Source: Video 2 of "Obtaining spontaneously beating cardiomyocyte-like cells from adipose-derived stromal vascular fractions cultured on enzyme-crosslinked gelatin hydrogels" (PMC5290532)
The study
The authors isolate the stromal vascular fraction (SVF, a mixed cell population) from inguinal fat of 4–6-week-old Sprague–Dawley rats. They culture it on gelatin hydrogel crosslinked with microbial transglutaminase, in high-glucose DMEM with 10% serum and ascorbic acid, for about two weeks, and test whether cells take on heart-muscle features. Cells on plain culture plastic are the controls.

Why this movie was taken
It is one of three movies (1–3) cited together in the observation of living cultured SVF cells. It is a single transmitted-light view, apparently from an inverted phase-contrast microscope with a video camera; there is no fluorescent marker, and no drug or external pacing is mentioned. The paper describes elongated, tube-like cells and small round cells in these cultures. The caption gives only the movie number, so the culture day, the exact field and how it differs from movies 1 and 3 are unsure; hydrogel culture is inferred from the text. No scale bar, clock or playback speed is given, and many frames are repeats.

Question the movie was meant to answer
Do the cells show any contractile activity, and if so, which cells, in what rhythm, and are different cells coordinated or independent?

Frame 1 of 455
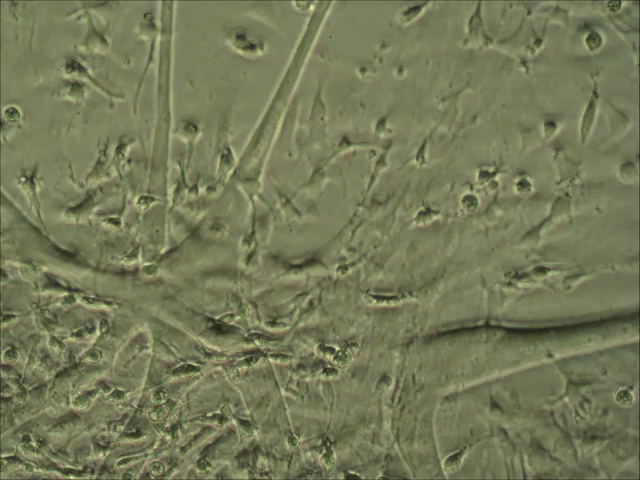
Rat inguinal fat, stripped of its adipocytes, has yielded a mixed stromal vascular population: typically mesenchymal progenitors, fibroblast-like cells, pericytes, endothelial cells and macrophages. Here these cells have settled into a heterogeneous culture. Spindle-shaped and branched cells reach out with thin processes, small round phase-bright cells sit singly or in clusters, and in the lower left the cells crowd into an overlapping layer. Two long, straight, parallel-sided structures run out of this layer, one tapering to a branched foot among the stromal cells. They match the paper's tube-like cells and may be myotube-like, though one still frame shows no striations or nuclei that would prove it. The broad dark curves are probably folds or edges in the gel or secreted matrix; a soft, deformable support like this would pass any cell's pull on to its neighbours.

In beating muscle cells, membrane depolarisation raises cytosolic calcium, actin and myosin shorten the cell, and calcium removal relaxes it; gap junctions can synchronise neighbours. The movie asks whether any cell here shortens rhythmically without pacing, and whether cells share one rhythm. Cells dragged passively through the matrix could mimic coordination. For now the culture looks attached and well spread, but a single frame cannot show whether anything contracts.

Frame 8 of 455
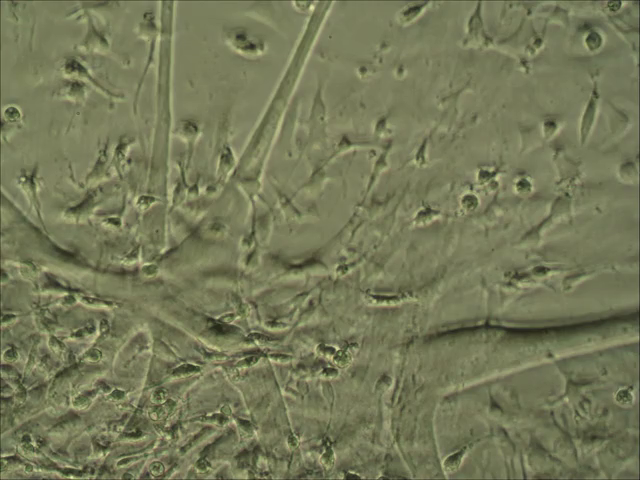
No cell visibly contracts, but the culture has hardly been sampled: these frames repeat essentially one stored picture. The tube-like cells keep their length, width and angle, and the spindle, branched and round cells hold their outlines, as they must if no new picture of them arrives. The stillness is therefore not evidence that the cells are relaxed, nor that a strong pull is absent close by.

Spontaneously active muscle cells spend part of each cycle relaxed, with cytosolic calcium low and few myosin heads pulling on actin, so any single picture could fall between beats or within one. Crawling and process extension by stromal cells usually take minutes or longer, so little change is expected from them. The picture gives a reference: a later, quick and reversible departure from these positions would point to contraction rather than migration.

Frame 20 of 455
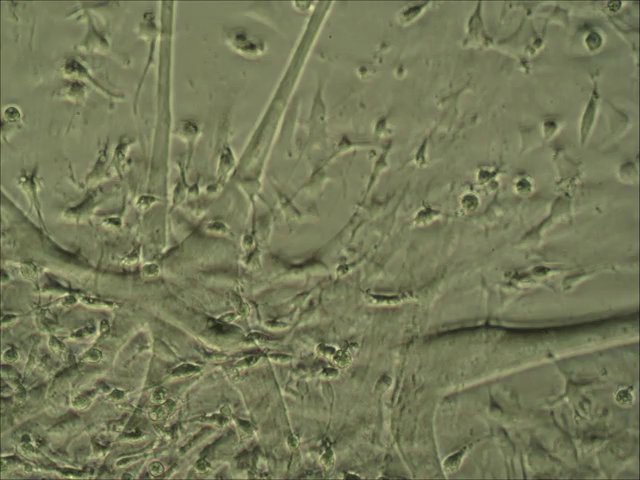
The culture has moved, most likely because a contractile cell pulled or released the soft support. Between the lower ends of the two tube-like cells, a stromal cell that was a blurred shadow becomes a sharply outlined spindle. Its neighbour on the strand below the oblique tube's foot and the round cell by the upright tube's base sharpen with it. The movement is broader than this patch: the crowded layer also shifts, while cells on the far side of the field keep their focus and position. A change confined to one side makes refocusing of the whole microscope unlikely. The sharpened cells probably shifted with the matrix rather than changing shape themselves.

This would fit actomyosin shortening, or its relaxation, passed through the gel. The tube-like cells are candidates, but neither visibly shortens. The whole change arrives in one new picture after a run of repeated frames, so its speed is unknown. One transition shows no rhythm, and neighbours moving together may simply be passengers.

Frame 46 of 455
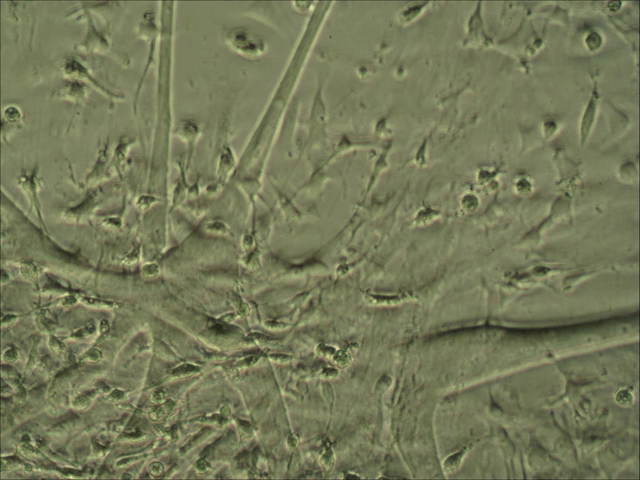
The culture appears to hold the position it reached in the last transition, but this hold cannot be taken as a biological pause. The frames show almost one picture over and over, with a nearly identical new one at about frame 25. The spindle cell between the lower ends of the two tube-like cells stays sharp, its neighbour on the strand stays in focus, and the tube-like cells keep their length and width because very little new information arrives.

The earlier shift may have been a contraction, a relaxation, or a single slip of the soft support that never reverses. A quick twitch-and-release beat is equally possible: the culture could have moved between pictures without being recorded. There is still no evidence of a rhythm or of coordination between cells.

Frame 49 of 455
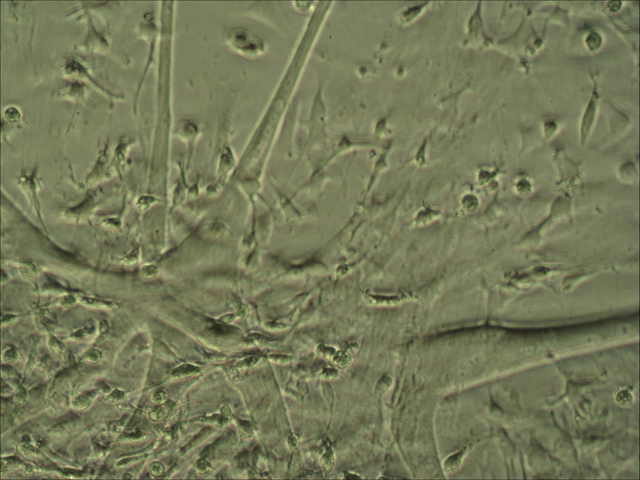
The culture has swung back, so the earlier movement was reversible, as expected of a contraction and relaxation cycle. The spindle cell between the lower ends of the two tube-like cells blurs again into a faint shadow. Its neighbour on the strand loses its crisp outline, and the round cell at the upright tube's base softens and shifts. The crowded layer moves with them, while cells on the far side of the field hardly change, which argues against refocusing of the microscope.

This makes the single irreversible slip I considered earlier unlikely. Probably a muscle-like cell pulls the soft support and elastic recoil restores it, carrying these cells through the focal plane as passengers. Which position is the contracted one is unclear, and neither tube-like cell visibly shortens. The change arrives in one new picture after many repeats, so it does not show how fast the tissue moved. One reversal is not yet a rhythm.

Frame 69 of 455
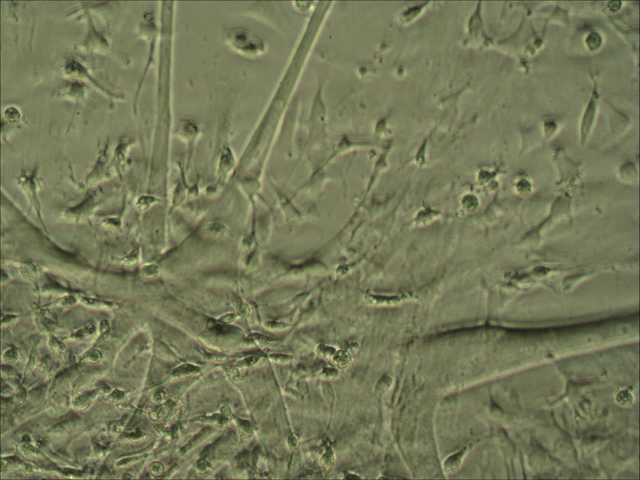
The culture is near the position it swung back to. The cell between the lower ends of the two tube-like cells stays a blurred shadow, its neighbour on the strand stays soft, and neither tube-like cell visibly shortens. Only one fresh picture of the whole field arrives, at about frame 63, so the apparent rest is mostly repetition, and the idea of two held states joined by abrupt switches has no support.

That fresh picture is not identical. The crowded layer changes more than the upper patch, a dark cell body where the strand meets the layer gains a slightly clearer lower edge, and the cells beside it shift a little. The lower tissue is therefore moving while the upper patch looks much the same. This could be a second contractile source, or one movement caught at a stage when its parts are not aligned. Neither rhythm nor coordination is established.

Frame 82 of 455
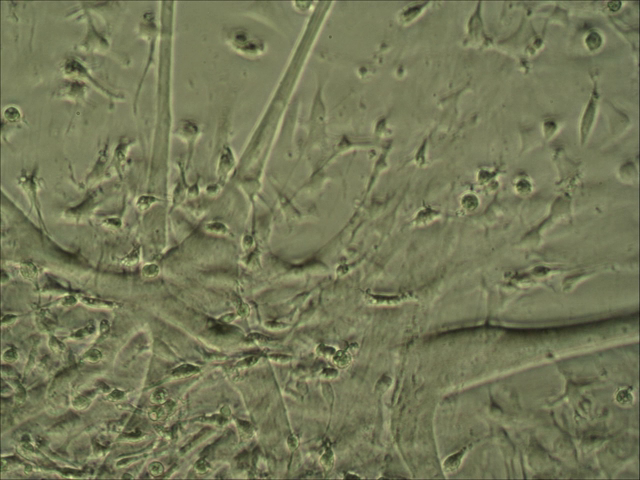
The culture has moved outward a second time, so a contractile source is probably cycling without external pacing. The cell between the lower ends of the two tube-like cells is a faint shadow in the stored picture until frame 82, where a new picture shows it as a sharp spindle. Its neighbour on the strand regains its crisp outline at the same time, and the crowded layer shifts again. All return close to their earlier appearance and place, as expected if an elastic support carries them along a repeatable path.

The two sharpenings appear 62 frames apart, but each happened somewhere within a gap of about 19 frames between pictures, and the tissue could have moved more than once unrecorded. One interval therefore gives neither a rate nor proof of regularity. Cells on the far side of the field stay still. The moving cells may share mechanical pull rather than electrical coupling, and neither tube-like cell visibly shortens.

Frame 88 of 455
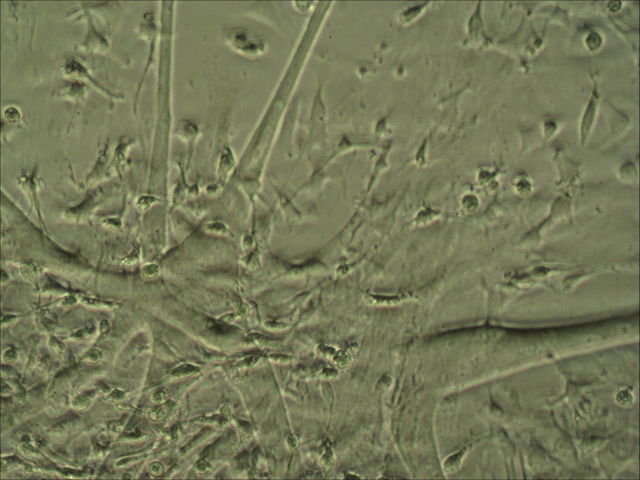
The culture stays in the sharp-focus position it has just regained. The spindle cell between the lower ends of the two tube-like cells keeps its crisp outline, as does its neighbour on the strand, and the tube-like cells and the cells to their right hold their shape and spacing.

Most of these frames repeat one picture, but a fresh one near frame 87 is almost identical to it. The tissue was therefore at nearly the same point of its movement in two pictures about five frames apart. It may have paused there, moved slowly, or gone through a full beat and come back. This stretch cannot tell these apart, so it does not show sustained tension or rest.

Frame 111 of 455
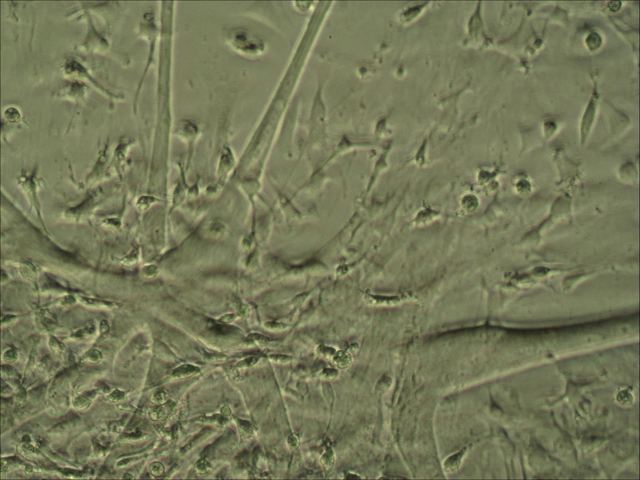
The tissue has swung back again, so it has now been seen through two out-and-back cycles without any pacing. The stored picture shows the spindle cell between the lower ends of the two tube-like cells crisp until frame 111, where it is a faint shadow at its earlier place. Its neighbour on the strand and the round cell at the upright tube's base soften with it, and the crowded layer shifts too.

The two blurrings and the two sharpenings each appear 62 frames apart, a first hint of a repeatable apparent cycle, although gaps of about 24 frames between pictures leave the true timing open. Faithful return favours an elastic support pulled repeatedly by a muscle-like cell over crawling or drift. Cells on the far side of the field show no matching movement, so the activity does not involve the whole culture. Neither tube-like cell visibly shortens, leaving the source and contracted phase unresolved.

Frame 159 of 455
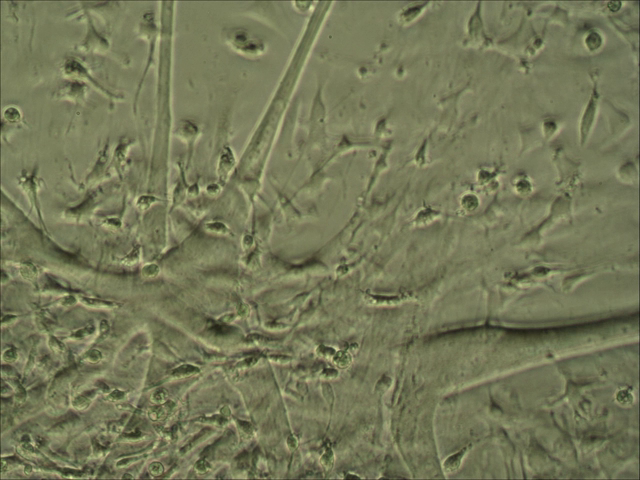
The tissue moves outward a third time, and the apparent timing now looks like a rhythm. The spindle cell between the lower ends of the two tube-like cells is a faint shadow in the pictures at 111, 116 and 130 and crisp at 145, with its neighbour on the strand. This is 63 frames after the second sharpening appeared, against 62 for the first gap, so the intervals fit a repeatable cycle within the uncertainty left by sparse pictures.

By 159 the small round cell beside the oblique tube's foot has sharpened last, while the dark cell body near the crowded layer softens. Cells lower in the culture are thus at a different stage from those near the tube's foot. The support may tilt or bend, or parts of one movement may be recorded at slightly different moments, so the slight lower movement noted earlier need not be a second source. The oblique tube's foot lies close to the response and remains a candidate. Distant cells stay still.

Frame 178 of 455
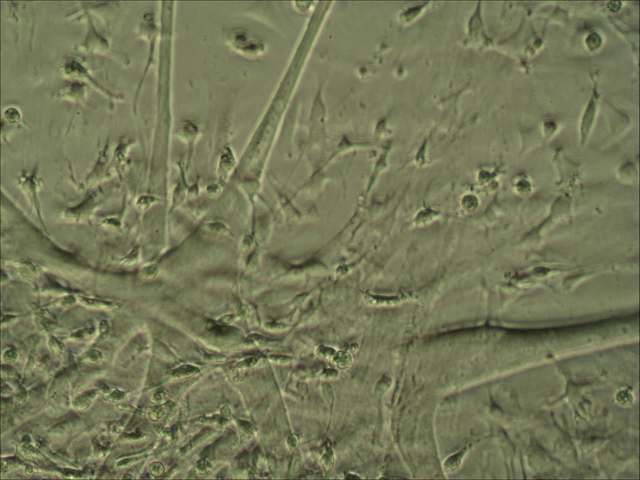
The tissue begins its third return, still without pacing. The spindle cell between the lower ends of the two tube-like cells is crisp through frame 172, then in the new picture at 173 loses much of its contrast, though its outline can still be made out. Its neighbour on the strand, the round cell at the upright tube's base and the small round cell by the oblique tube's foot soften with it, so these cells still share one movement. The strand neighbour and the round cell have softened further than the spindle, so the parts of the tissue are caught at different stages.

This partly blurred state shows that the path includes intermediate positions and is not a switch between two fixed ones. The blurred pictures now begin at 49, 111 and 173, each 62 frames apart, which supports a repeatable apparent rhythm, with gaps of up to 24 frames leaving it approximate. Neither tube-like cell visibly shortens and distant cells stay still, so the motor is unidentified, and the shared movement may be mechanical rather than electrical.

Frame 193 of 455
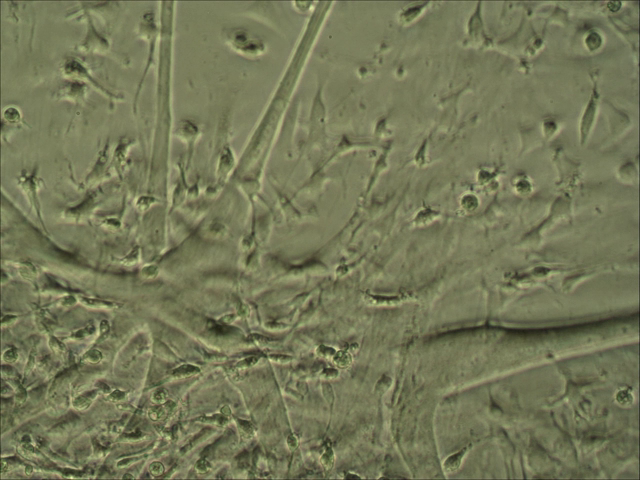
The tissue completes the return that had begun. The spindle cell between the lower ends of the two tube-like cells is already partly blurred at frame 178, and in the next new picture, at 193, it is only a faint shadow. The small round cell and the granular cell beside the oblique tube soften with it, while the strand neighbour, already soft, changes little. Their shared loss of focus fits one pull or recoil shifting the matrix out of the focal plane.

Cells around the oblique tube finish their change after those lower down, which are already soft. This could be a lag through the gel, or the tube end being recorded slightly out of step with the lower tissue. Neither tube visibly shortens and distant cells stay still, so the motor remains unidentified.

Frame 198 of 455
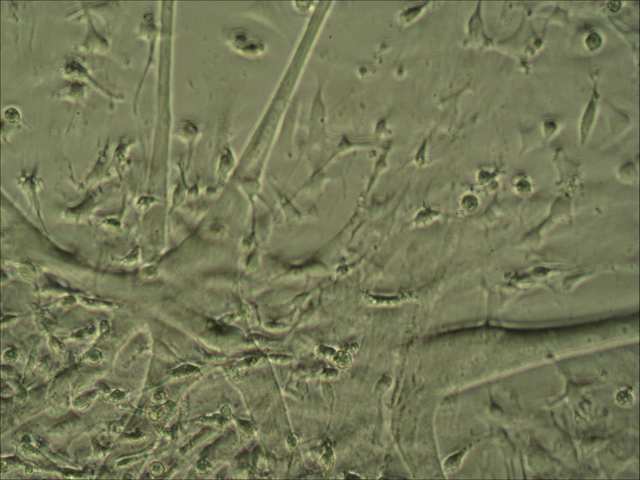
The culture does not visibly change. The spindle cell between the lower ends of the two tube-like cells stays a faint shadow, and its neighbour on the strand and the cells around the oblique tube's foot keep their outlines and spacing.

These frames repeat nearly the same picture, so the stillness does not show that the force on the support has settled, and it neither tests the rhythm nor tells whether the blurred position is the relaxed or the contracted one.

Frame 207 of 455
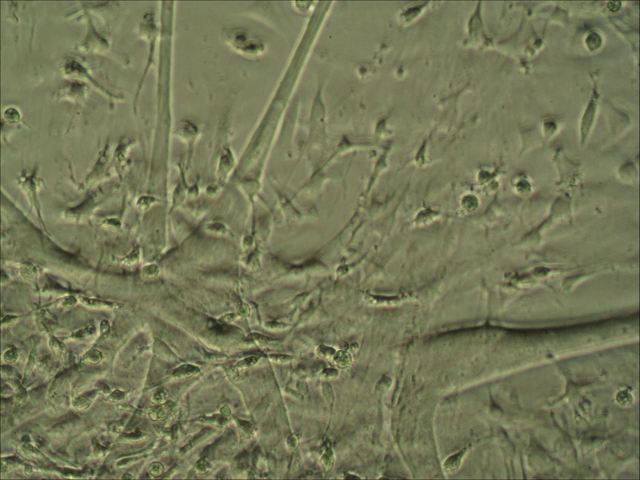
The tissue has moved outward again, the fourth sharpening seen, so the unpaced activity continues. The spindle cell between the lower ends of the two tube-like cells is a faint shadow up to frame 206 and crisp in the new picture at 207. Its strand neighbour rounds into focus with it, the round cell at the upright tube's base sharpens, and the small round cell by the oblique tube's foot changes more weakly. All return close to their earlier appearance, which again fits one pull or recoil on an elastic support.

This sharpening appears 62 frames after the third, matching the earlier gaps of 62 and 63. The repeat is therefore even as far as the sparse pictures allow, although beats falling between pictures would not be seen.

Cells on the far side of the field stay still and neither tube visibly shortens, so the motor and the contracted phase remain unidentified.

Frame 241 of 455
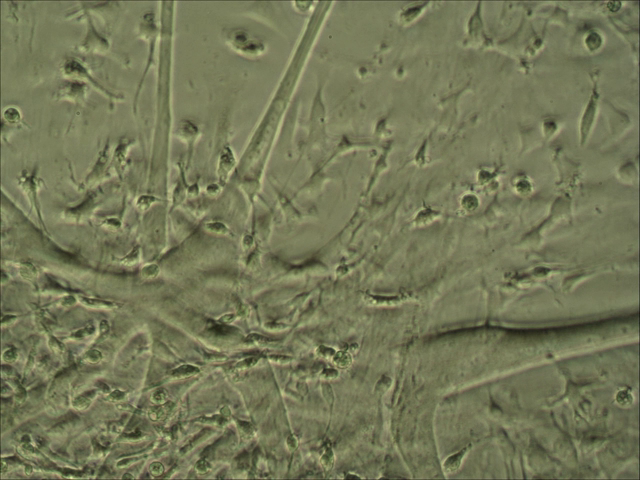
The tissue is caught at several stages of one excursion, and different cells pass through focus at different moments. The spindle cell between the lower ends of the tube-like cells is crisp throughout. In the new picture at 221 the small round cell by the oblique tube's foot sharpens into a clear disc. In the next, at 241, the round cell at the upright tube's base and the strand neighbour have softened, while the cells by the oblique tube stay sharp. Cells lower in the culture thus run ahead of those nearer the tube. This fits a support that tilts or bends, but a camera that records the field line by line during a fast beat would give the same order. The steps themselves only reflect when pictures were stored.

The oblique tube's lower shaft shows a row of small bodies, possibly nuclei, vacuoles or granules, and its edges shift slightly, so this tube moves with the patch, whereas the upright tube's shaft stays put. The oblique tube may be motor or passenger. Cells on the far side of the field stay still.

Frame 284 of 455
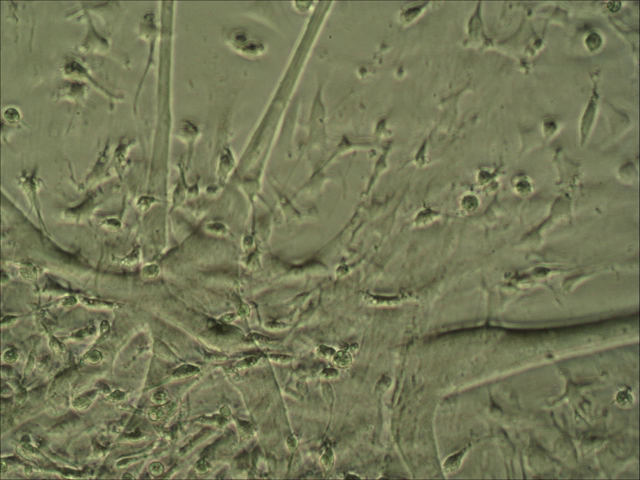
The tissue goes through another out-and-back cycle, here recorded in more pictures than usual. The spindle cell between the lower ends of the two tube-like cells is crisp at 241, half faded at 245 and 251, a shadow by 260, begins to darken at 279 and is crisp again at 284 with its strand neighbour. Where pictures are closer together the change looks gradual, so the abrupt switches elsewhere are probably a result of missing pictures rather than of a snapping support. The softening of the lower cells at 241 was the start of this return.

The fifth sharpening appears 77 frames after the fourth. With both fixed only to the gaps between pictures, this is compatible with an apparent cycle of roughly 70 frames. The cells again do not move together: by 284 the small round cell by the oblique tube's foot is still soft. Fine creases near the dark cell body are clearer, possibly strain in the matrix or merely focus. Neither tube visibly shortens, and cells on the far side of the field stay still.

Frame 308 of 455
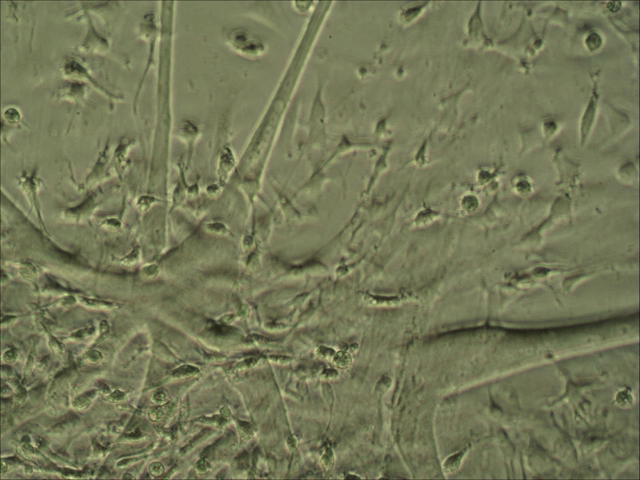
The tissue has moved to a later stage of the same excursion. The only new picture of the whole field is at 308, and in it the small round cell by the oblique tube's foot has sharpened and that tube's row of bodies reappears, while the dark cell body and the cells beside it near the crowded layer soften. The spindle cell is crisp in both pictures. The apparent 20-frame hold before this is repetition, so it does not show a second pull.

The order is the same as in the two previous sequences: lower cells ahead, then the spindle, then the small round cell nearest the tube. A repeated, fixed order argues for one linked movement rather than two independent motors. It could be a tilting or bending support, or one rapid movement recorded line by line.

The creases fade with the lower cells, so their earlier clarity may have been focus, not the matrix strain I suggested. Neither tube visibly shortens and distant cells stay still, so the motor and contracted phase remain unknown.

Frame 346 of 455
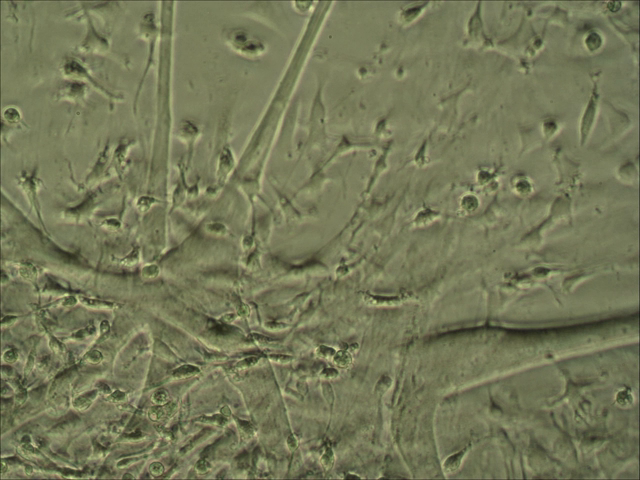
The tissue swings back for a fifth time and starts a sixth cycle, still unpaced. The spindle cell between the lower ends of the two tube-like cells is crisp to frame 321 and a shadow in the new picture at 322, and it has partly darkened again at 346. The small round cell by the oblique tube's foot softens in the same picture as the spindle, as that tube's row of bodies fades. At 346 the lower cells and the creases near the crowded layer have cleared while the small round cell is still soft, so the lower tissue again runs ahead of the cells nearest the tube.

This partial sharpening comes 62 frames after the fifth, so the apparent rhythm continues. The order is the one seen before, lower cells first, and needs no second motor: a lag across the gel or line-by-line recording of one movement would both produce it. Cells on the far side of the field stay still and neither tube visibly shortens, so the motor remains unidentified.

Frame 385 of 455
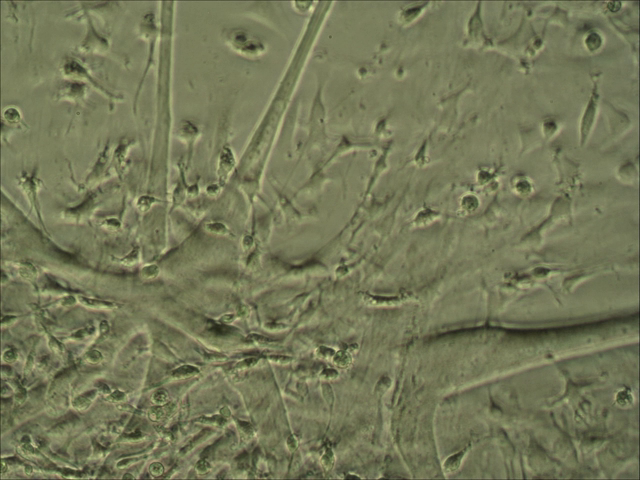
The tissue completes a sixth outward movement without pacing. The spindle cell between the lower ends of the two tube-like cells is half sharpened in the picture held from 346 to 369 and crisp at 370, where the small round cell by the oblique tube's foot is sharp as well. At 385 the round cell at the upright tube's base, the strand neighbour and the dark cell near the crowded layer have softened, while the small round cell stays clear and the oblique tube's row of bodies shows again. The lower cells are thus already on their way back as the cells by the tube remain in focus.

The lack of progress after 346 was repetition, not a pause, so the sixth sharpening lies between 346 and 370, about one apparent cycle after the fifth. The same order has now recurred in several cycles, which favours one linked movement over two motors. Neither tube visibly shortens and cells on the far side of the field stay still, so culture-wide coordination is unsupported.

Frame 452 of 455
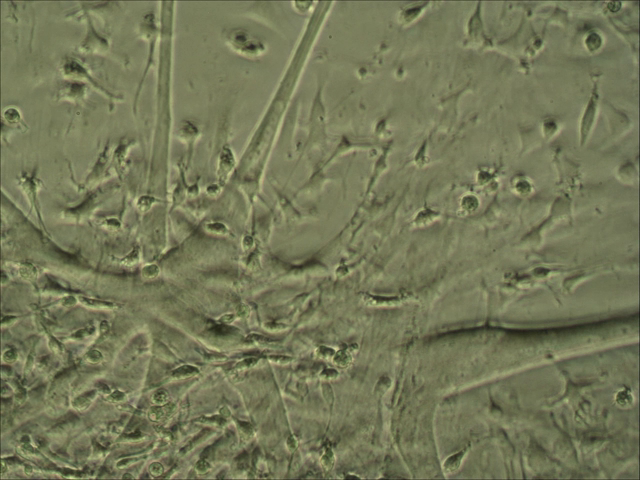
The tissue completes a sixth out-and-back cycle and starts a seventh without pacing. The spindle cell between the lower ends of the two tube-like cells is crisp to frame 403, a shadow from 404 and crisp again at 433, and its strand neighbour softens and returns with it, as expected of cells carried on one elastic support. Taking all cycles together, one steady apparent period of about 70 frames fits the positions well, so the unevenness I kept noting comes mainly from sparse pictures. Beats faster than the pictures could still be disguised as this slow cycle.

The creases near the dark cell body are clear at 441 and fainter by 452, as the small round cell by the oblique tube's foot sharpens, repeating the familiar order. Tissue to the left and below shifts toward the oblique tube's foot when the spindle is crisp, which suggests a pull along that tube, so it becomes the leading candidate for the motor. Cells on the far side of the field stay still, so the activity is not culture-wide.

